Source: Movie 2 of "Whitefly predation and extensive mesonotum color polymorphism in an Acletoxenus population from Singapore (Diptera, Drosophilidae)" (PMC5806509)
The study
The authors found Acletoxenus cf. indicus on whitefly-infested chilli plants (Capsicum annuum) on a Singapore campus. They watched larvae and adults in the field and ex situ, and studied larval morphology, life cycle, parasitism and species identity. The whitefly is Aleurotrachelus trachoides.

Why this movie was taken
It is part of the behavioural record of the larvae. For ex-situ observations, individuals were placed on whitefly-infested leaves under a dissection microscope and filmed with a Canon LEGRIA HF S30 camcorder; the round field of view fits this, but the paper does not say so for this clip. Wild-collected population, ordinary colour video, no stain or marker. Single panel. Printed labels read "Acletoxenus Larva Feeding & Camouflage" and "1x speed" (real time, at least where shown). No clock or scale bar is visible in the frames checked; third-instar larvae are 3-4 mm long and about 1 mm wide, but the instar filmed is not stated. The first frame is nearly black.

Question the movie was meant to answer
How does the larva behave on the leaf, does it feed on whiteflies and how, and what does its body surface look like against the leaf?

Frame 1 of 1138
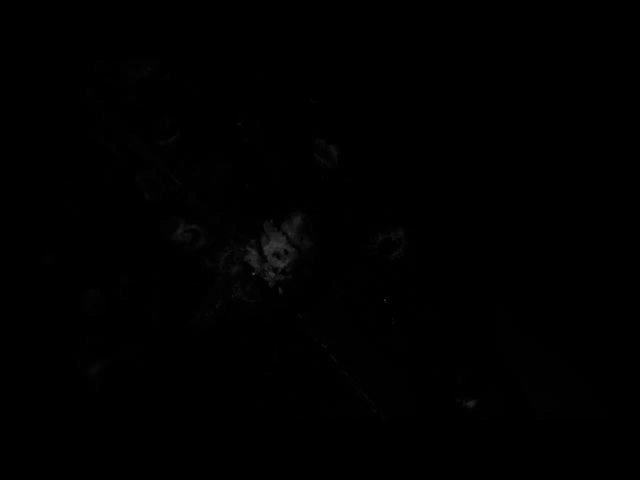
The system is a predator living among its prey: an Acletoxenus larva, a legless fly maggot, on a chilli leaf infested with the whitefly Aleurotrachelus trachoides. Whitefly nymphs settle on the leaf, insert their stylets into phloem and secrete wax; after the mobile first instar they stay put, so a slow maggot can reach them. Fly larvae of this type generally crawl by waves of body-wall contraction and feed with paired mouth hooks and a pumping pharynx, which suits opening small prey and drawing out their fluids. From other work, Acletoxenus larvae have a sticky surface that gathers wax and debris. The clip asks whether and how this larva feeds, and whether that covering hides it against the leaf.

For now the colony can be made out only faintly, because the movie opens almost black. Several pale rings with dark centres are scattered over the leaf, probably wax fringes around whitefly nymphs or puparia, and a thin straight line among them is probably a leaf vein. The brightest, ragged clump is probably white wax, perhaps carried on the larva's back, but wax heaped over crowded whiteflies would look the same. Neither head nor body outline can be identified, and a single frame cannot show crawling or feeding.

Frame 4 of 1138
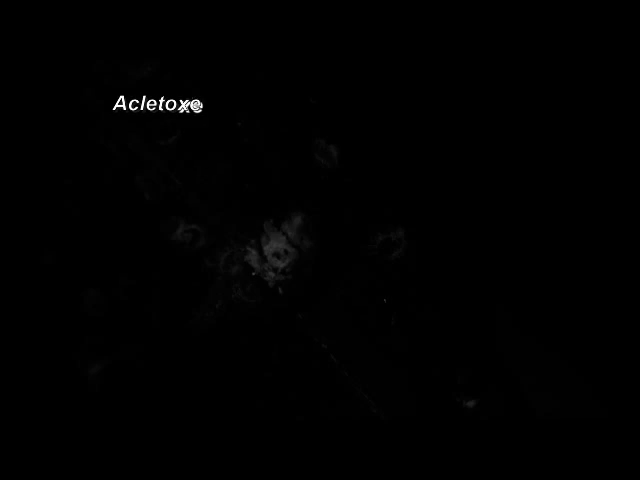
Neither the colony nor the presumed larva visibly changed over these three frames, probably about a tenth of a second at ordinary video rates. The ragged waxy clump keeps its outline and its place among the ringed, probable whitefly nymphs, and only the title is being written over a scene that is still almost black.

Stillness is expected of settled nymphs, which are anchored by their feeding stylets, but it says little about the larva. A maggot's crawling wave generally takes around a second, and small mouth-hook or pharyngeal movements would be lost in this darkness. The clump could therefore be a resting or feeding larva under its wax, or simply wax over crowded whiteflies. Movement of the clump relative to its fixed neighbours would favour the larva.

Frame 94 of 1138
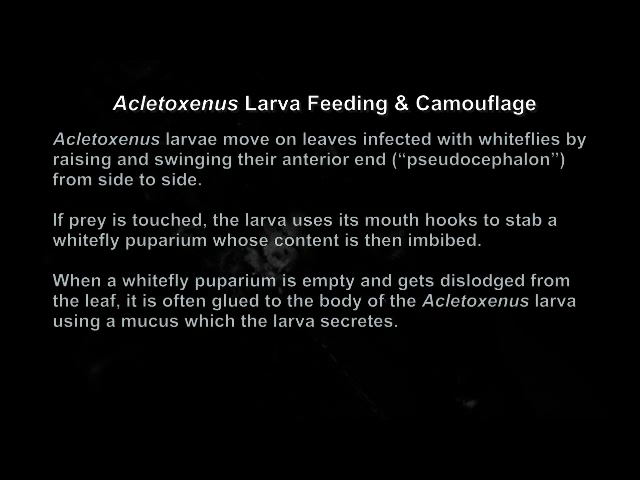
The presumed larva and its neighbours show no behaviour in this interval: the waxy clump and surrounding rings keep their places for 90 frames, about three seconds at ordinary video rates. A crawling or searching maggot would probably have shifted by then, but this may be a frozen image behind the caption, so the stillness here and in the earlier frames cannot be read as rest.

The caption gives the authors' own account, not yet visible. The larva raises and swings its pseudocephalon, the reduced, capsule-less head, from side to side; this probably widens the search of an animal that finds prey by touch. On contact, its mouth hooks stab a whitefly puparium and it imbibes the contents. Emptied, dislodged puparia are often glued on with secreted mucus, so the covering may include prey remains as well as wax. The dark-spotted patch in the clump could be one such case, but this is a guess.

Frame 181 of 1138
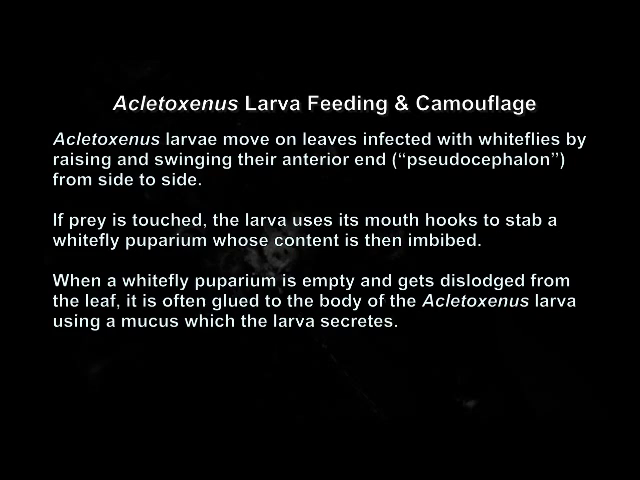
Neither the presumed larva nor the whiteflies show any visible behaviour here: the waxy clump, the rings around it and the probable vein have all kept their places since the movie opened, about six seconds ago at ordinary video rates. A larva could hold its trunk this still with its mouth hooks sunk in prey, but its pharyngeal pumping would probably move some of the front end. The complete lack of change therefore makes a frozen image behind the finished caption more likely than a resting or feeding animal, though small movements could be lost in this darkness.

The stillness gives no evidence for or against searching, stabbing or gluing of prey remains, and it cannot settle whether the clump is a covered larva or wax over crowded whiteflies.

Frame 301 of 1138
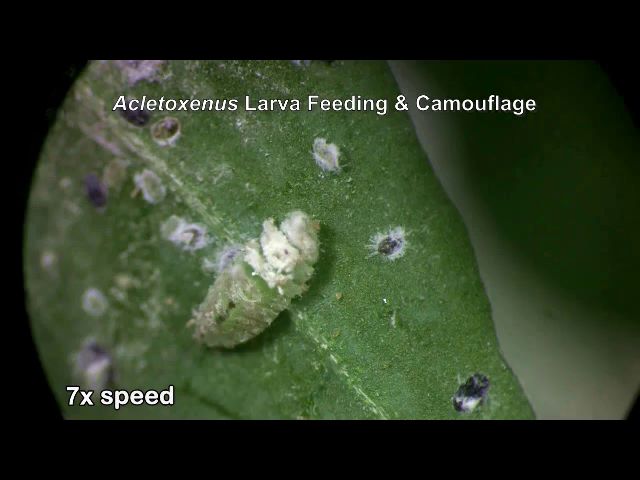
The larva can now be identified: a plump, segmented maggot lying across the leaf vein, with green body showing through a thin fuzzy coat and a heap of white wax over one half. The dark-spotted clump has kept its place since the dark opening, which settles the earlier doubt: it is a load on the larva's back, not wax over crowded whiteflies. Mucus probably holds it there, and the spot may be a prey remnant, though no gluing is seen.

Around it, dark whitefly puparia sit in fringes of wax filaments, while paler ones may be younger nymphs or emptied cases. The green body resembles the leaf and the load resembles the colony's wax, a plausible disguise, but its protective value is untested here.

One waxy whitefly lies against the larva's side, but no mouth hooks or swinging head can be made out, so feeding is unproven. The 7x label means later movements will look faster than life.

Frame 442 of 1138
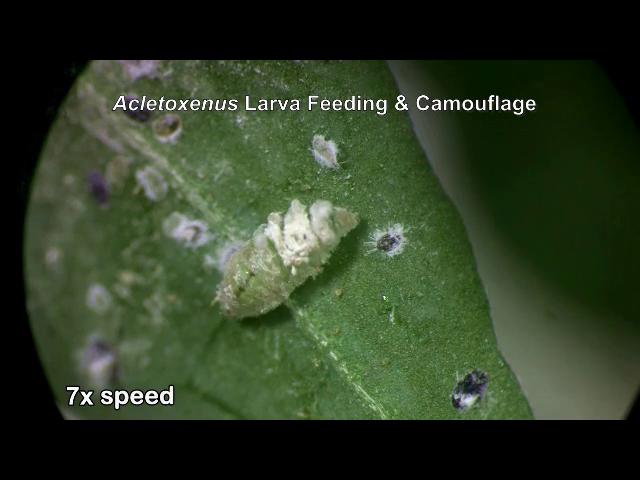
The larva is searching for prey, and its waxy half is now shown to be the front. It first draws its rear forward by about a fifth of a body length, real crawling, then holds the rear nearly still while the narrow front end bends to one side, shortens, and reaches far to the other. This is the head-swinging the caption described, taking roughly half a minute of real time if playback is about 30 frames per second. In Drosophila larvae, one-sided contraction of the front segments drives such sweeps (PMC3156121), and pressure on the haemolymph probably extends the front here.

One reach brings the tip close to a pale, fringed whitefly, but it halts just short of the fringe, soon withdraws and swings toward a darker puparium, stopping short of that too. The pale one was not clearly touched, so it was probably missed rather than tested and refused. The whitefly beside its flank stays put as the larva moves on, so it was probably not prey being fed on.

The wax load parts into ridges as the front lengthens yet keeps its arrangement, so it is firmly stuck to successive segments.

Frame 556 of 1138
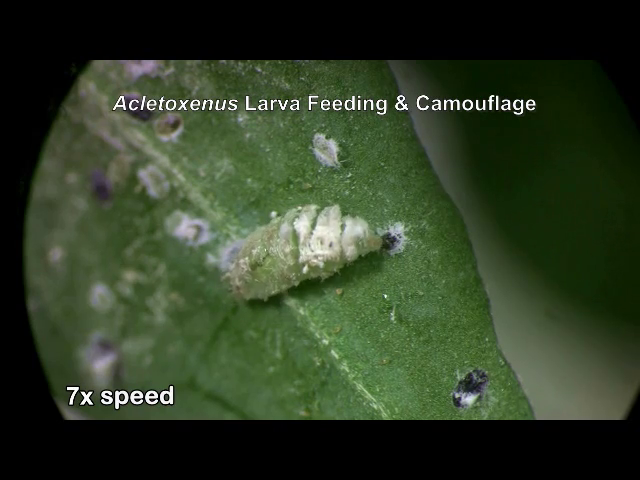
The larva has found prey: after two brief encounters it settles its front end on the dark, fringed puparium. It first reaches the outer fringe and sweeps past to one side. Swinging back, it covers the near fringe and meets the edge of the dark body for about a second of real time (7x, if playback is about 30 frames per second), then withdraws. It shortens and turns toward the pale whitefly, again stopping just short, before swinging round and staying on the dark one.

Meeting the prey, leaving and returning fits a search by touch or very short-range chemical cues, perhaps with some sampling before attack; fly larvae generally carry such sense organs on the pseudocephalon. The view from above cannot tell a light touch from a head held just over the wax.

The tip now covers the near edge of the puparium and its wax fringe, so the fringe does not keep the larva off. This contact lasts four to five seconds. Meanwhile the rear creeps forward in short steps, roughly a sixth of a body length in all, and the trunk lines up with the prey. Gripping mouth hooks could provide a new front anchor, but they are hidden. The puparium is neither dislodged nor visibly emptied, so stabbing and feeding are probable next steps, not yet shown.

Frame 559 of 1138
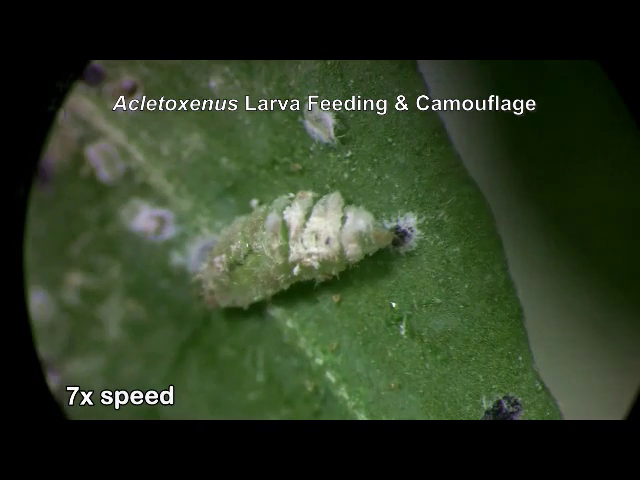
The larva keeps its front end on the puparium, and neither animal visibly changes posture. The leaf view is enlarged by nearly a quarter here, so the larva's larger size is not stretching. Measured against the fixed whiteflies, its rear, trunk and tip hold their places, and the ridges of wax on its back keep their spacing. The microscope's zoom was evidently changed between shots, so an unknown time may be missing, and the length of the contact can only be given as a minimum.

The closer view shows the front end as a narrow, tan, nearly wax-free cone meeting the dark body of the puparium inside its fringe. A clean tip would suit an animal that finds prey by touch or taste and must bring its mouth hooks to the cuticle, though how it stays clean is not shown. The sustained contact, after so many sweeps, is consistent with the larva beginning to feed, but the puparium is still dark and in place, so piercing and emptying remain unproven.

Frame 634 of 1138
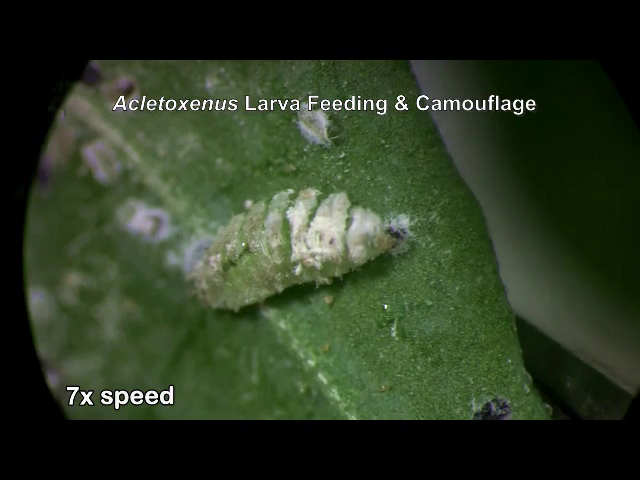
The larva has stopped searching and presses its front end further onto the puparium, probably feeding. Over about ten seconds of real time (7x, if playback is about 30 frames per second), the wax-laden front segments push forward by about 4% of the body length while the rear follows only slightly. The prey does not move on the leaf, so the tan tip comes to lie over more of its dark body. The front also sways slowly from side to side. It then stays there to the end of this 17-second stretch, with none of the earlier sweeping; the last small shift is the leaf moving with both animals.

Lengthening the front against a planted rear would drive the head into the prey, as expected if mouth hooks are working into the cuticle or the mouth is reaching deeper. The sway is too slow and irregular to be read as pharyngeal pumping, and neither hooks nor pumping can be seen. The grooves between the green rear segments become clearer; this could be shallow contraction of the body wall, though focus could also contribute.

The puparium keeps a dark body and white fringe at the larva's tip, without clear collapse or detachment. Its wax has not ended the contact, but emptying is still unproven.

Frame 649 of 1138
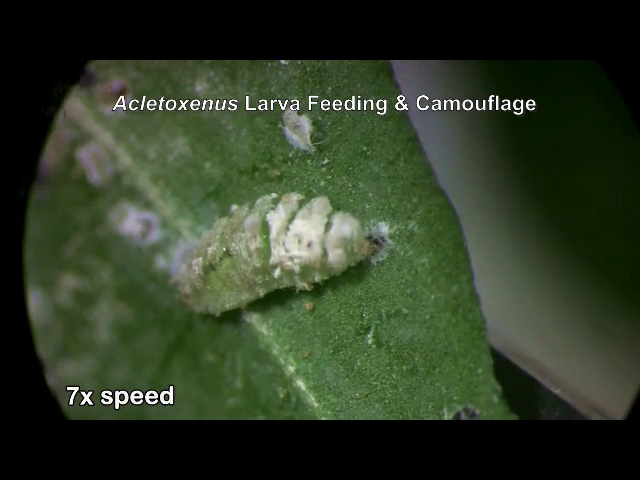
The larva keeps its hold on the whitefly and is probably still feeding, adding about 3.5 seconds of real time to the contact (7x, if playback is about 30 frames per second). The leaf shifts and tilts slightly under the microscope, yet the larva's front end stays on the puparium, and both move with the neighbouring leaf spots. The larva therefore neither crawls nor lets go when its leaf is disturbed. Embedded mouth hooks could secure the front while mucus or body-wall grip holds the trunk, but neither attachment can be seen.

The puparium remains dark inside its wax fringe and travels with the leaf, so it has not visibly been pulled free or emptied. The rear grooves that had sharpened earlier now look softer as tilt and focus change, which weakens my suggestion of shallow body-wall contraction. The wax ridges keep their order along the back, showing that the load stays stuck through this movement.

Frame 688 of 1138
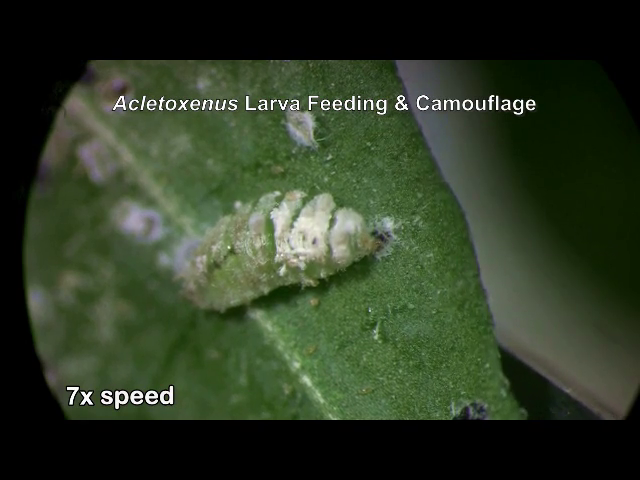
The larva remains at the same puparium and is probably still feeding, with no visible change in behaviour over roughly nine more seconds of real time (7x, if playback is about 30 frames per second). Its tan front end stays against the dark whitefly, and the rear keeps its place across the leaf vein. The small displacement is shared by the vein and neighbouring whiteflies, so the leaf moved, not the larva.

The contact now totals at least half a minute, well over half as long as the whole filmed search, so this is more than a passing touch. Draining a whitefly through a small puncture would take sustained pharyngeal pumping, and a still trunk fits that. However, no rhythmic movement of the front segments stands out from the slight changes in focus, and the puparium is still dark, fringed and attached. A slow loss of fluid inside a stiff, dark case could go unseen, so its unchanged look does not rule feeding out.

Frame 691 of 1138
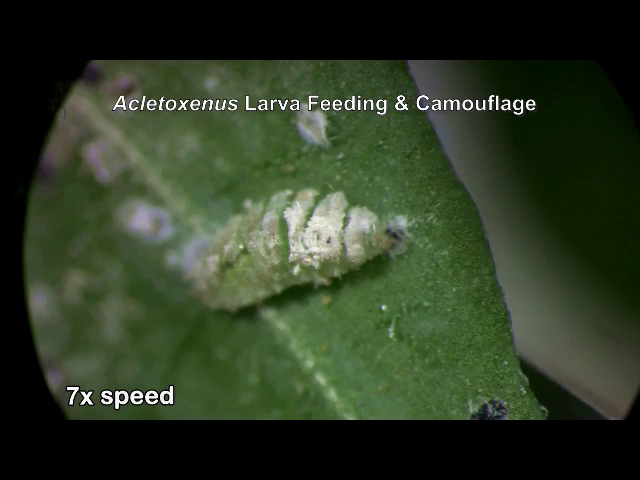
The larva keeps its hold on the puparium and is probably still feeding; neither animal visibly changes behaviour in these three frames, about 0.7 seconds of real time at 7x. The leaf slides and turns slightly, carrying the vein, the pale whitefly, the larva and its prey along together, so the larva has not crawled, and this further disturbance does not break the contact.

Focus has moved up from the leaf surface, so the puparium looks softer while the wax on the front segments sharpens. This means the load stands clear of the leaf on the larva's back, in blocks separated by bare grooves. Such gaps probably let the segments bend and telescope without shedding the cover. The small dark spot stays embedded in the same block, still consistent with a stuck prey fragment. The softer puparium is not evidence of emptying.

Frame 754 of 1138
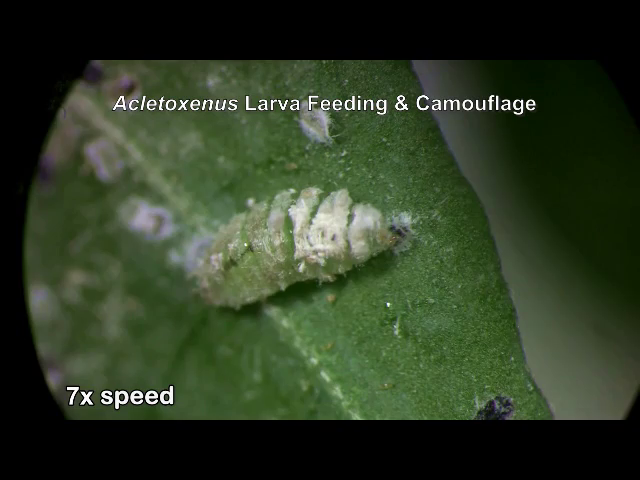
The larva keeps its head on the same puparium and is probably still feeding, bringing the contact to at least about three-quarters of a minute of real time (7x, if playback is about 30 frames per second). The leaf drifts and tilts a little early on, then settles. Larva and prey move with it, and during the quieter stretch the larva neither crawls nor resumes its sweeps. Its hold therefore does not depend on the leaf being disturbed: a larva merely bracing itself would be expected to resume searching.

With the leaf surface sharper again, the tan tip is still seen to end at the puparium's dark body, inside a fringe that remains largely intact. So far the larva works at one spot without clearing away the wax or pulling the prey loose, as expected if it drains fluid through a small puncture. The puparium has not clearly paled or collapsed, and no pumping or swelling of the larva can be made out, so intake remains inferred.

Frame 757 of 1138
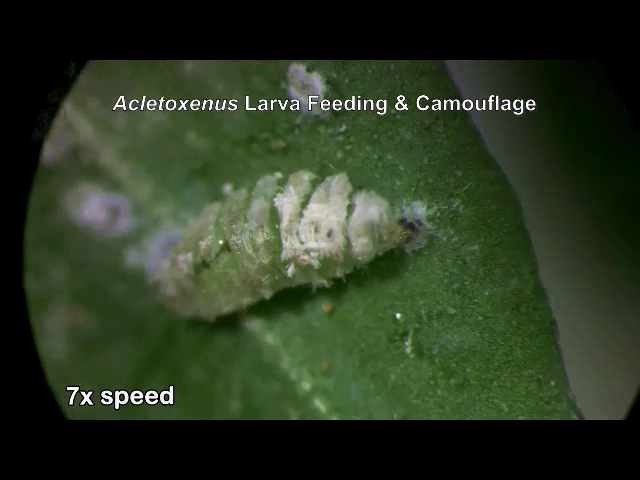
The larva keeps its head on the same puparium and is probably still feeding, with no clear change in behaviour. The magnification rises again by nearly a quarter, evidently between two shots, so some contact time may be missing. The larva's length and its distance to the nearby pale whitefly grow by about the same proportion, so it has neither stretched nor crawled.

The closer view shows the tan front cone overlapping the near side of the puparium's dark body, not just its fringe. That places the mouth where hooks could reach the cuticle, although neither hooks nor a puncture can be seen, and much of the case still looks dark. On the back, bare green grooves separate the wax blocks, and the rear carries only a thin, patchy coat. The cover is therefore uneven and heaviest toward the front, perhaps because that end meets the waxy prey.

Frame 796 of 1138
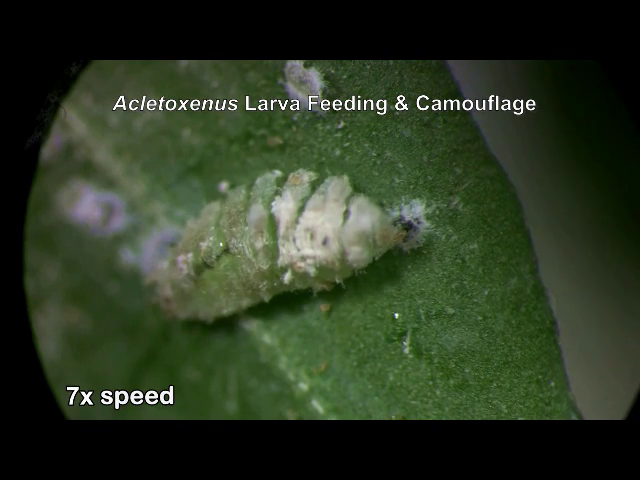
The larva is probably still feeding at the same puparium, bringing the contact to at least a minute of real time (7x, if playback is about 30 frames per second). For most of this interval it neither crawls nor sweeps, and its trunk holds still.

In the last two to three seconds the larva braces and shifts its body. The wax-laden front swings to one side by about 4% of the body length and draws back slightly, while the rear moves forward by about 2%. The leaf and prey stay almost still, so this is the larva's own movement rather than leaf tilt. The tan tip stays at the near side of the puparium throughout. Contracting longitudinal muscles would telescope the trunk in this way against a head anchored by its mouth hooks, perhaps to adjust the bite or pull on the prey. A single shift is not evidence of rhythmic pumping.

The puparium remains dark and fringed where it can be seen, with no clear collapse, so intake is still inferred from the long hold.

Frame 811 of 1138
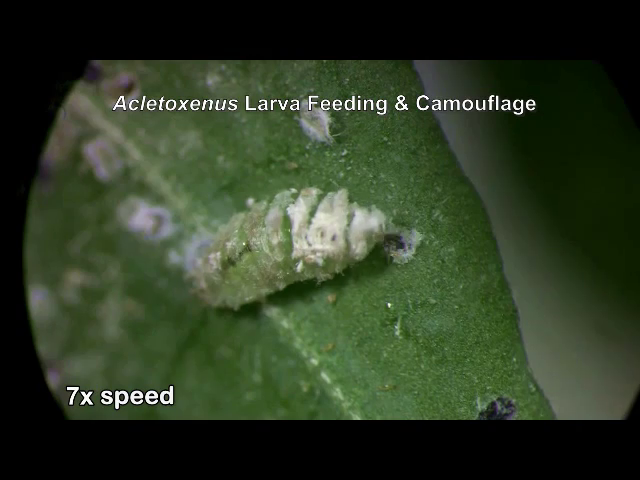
The larva pulls the whitefly puparium off the leaf with its front end. Over about two to three seconds of real time (7x, if playback is about 30 frames per second), the dark case tips up and turns until its fringed body stands nearly edge-on at the tan head, leaving shaded, bare leaf and a scrap of wax where it had lain. The trunk and rear hold still, so a lift by the head, probably with mouth hooks sunk in the cuticle, explains this better than leaf movement. The long hold at one spot therefore ends in detaching the prey.

After a cut to lower magnification, with an unknown time missing, the case again lies flat at the tip, slightly displaced on the leaf. The larva may have lowered it after turning it, perhaps to reach remaining contents. In another clip from the same study (Movie 1), a larva tips up a whitefly in the same way, sets it down looking pale, and withdraws. Here the case looks ragged with a paler patch but is still largely dark, suggesting at most partial emptying, and no fluid is seen passing. Lifting could also precede gluing it to the back; that has not been shown.

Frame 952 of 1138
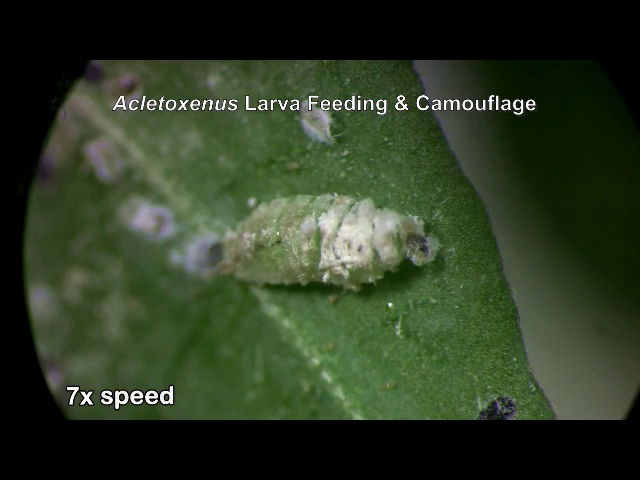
The larva now carries the detached puparium on its head and swings it about, confirming that the prey is free of the leaf. Over roughly half a minute of real time (7x, if playback is about 30 frames per second), the front stretches forward, bends to one side, shortens and swings back with the case raised, then reaches out and shortens again. The case turns between positions yet never drops, so mouth hooks, sticky mucus or both probably hold it.

The leaf stays still, so the rear's shift is real crawling: it draws forward in steps, the last as the front shortens, and uncovers more of the whitefly behind it.

Repeated turning could expose remaining contents or bring the case toward the back for gluing. It ends close to the leading wax, with a dark and paler patchy body inside its fringe, but it has not joined the load. Partial emptying remains probable, and the existing wax blocks stay stuck through all this bending.

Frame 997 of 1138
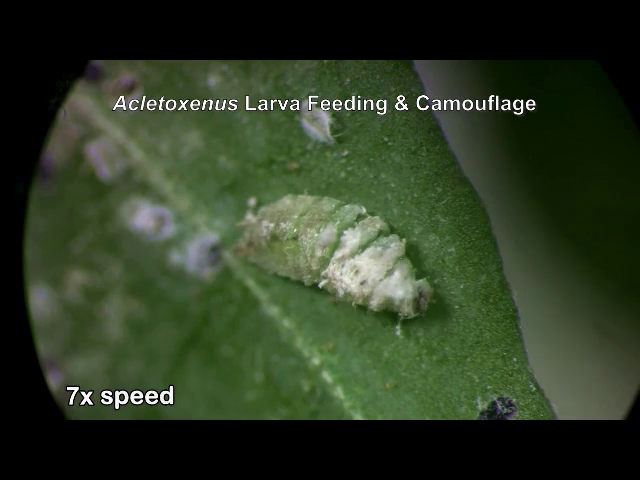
The larva turns its body to a new heading while still holding the detached puparium at its head. Over about ten seconds of real time (7x, if playback is about 30 frames per second), the head first lifts the case to one side, then quickly stretches and swings it to the other. The front then shortens and the case stays there, edge-on. Lastly the rear draws forward and pivots, clearing the whitefly it had covered. The neighbouring whiteflies stay in place, so this is crawling.

The bend opens bare green grooves on its outer side and crowds the wax blocks on its inner side, as expected if longitudinal muscles shorten one flank. The blocks keep their order, and the spot stays embedded.

The case now sits against the leading wax, but it still moves with the head, so gluing is not shown. The larva could be extracting remains, positioning the case for its load, or simply carrying it; its edge-on view hides how empty it is.

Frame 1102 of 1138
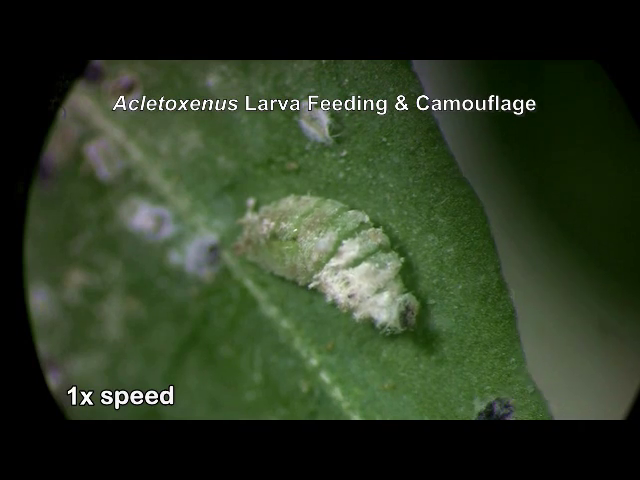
The larva bends its front further toward the side it had already turned to and keeps the detached puparium at its head, now probably handling or draining it rather than travelling. In the fast section, within a few seconds of real time, the front lengthens and swings over while the rear stays planted, and the case goes with it. It then shortens a little, crowding the leading wax blocks.

The label now reads 1x, so the last two to three seconds are at true speed. The trunk holds still and only the front draws back slightly, a slow pull that longitudinal muscles would produce. No rhythmic pumping can be made out, though the case hides the mouth.

The case caps the head, a dark, mottled body in a pale fringe, so some contents or just dark cuticle remain. It touches the leading wax, which would favour sticking, but it still follows the head, so gluing to the back remains unproven. Its fringe blends with the load, extending the larva's whitefly-like cover, at least for now.

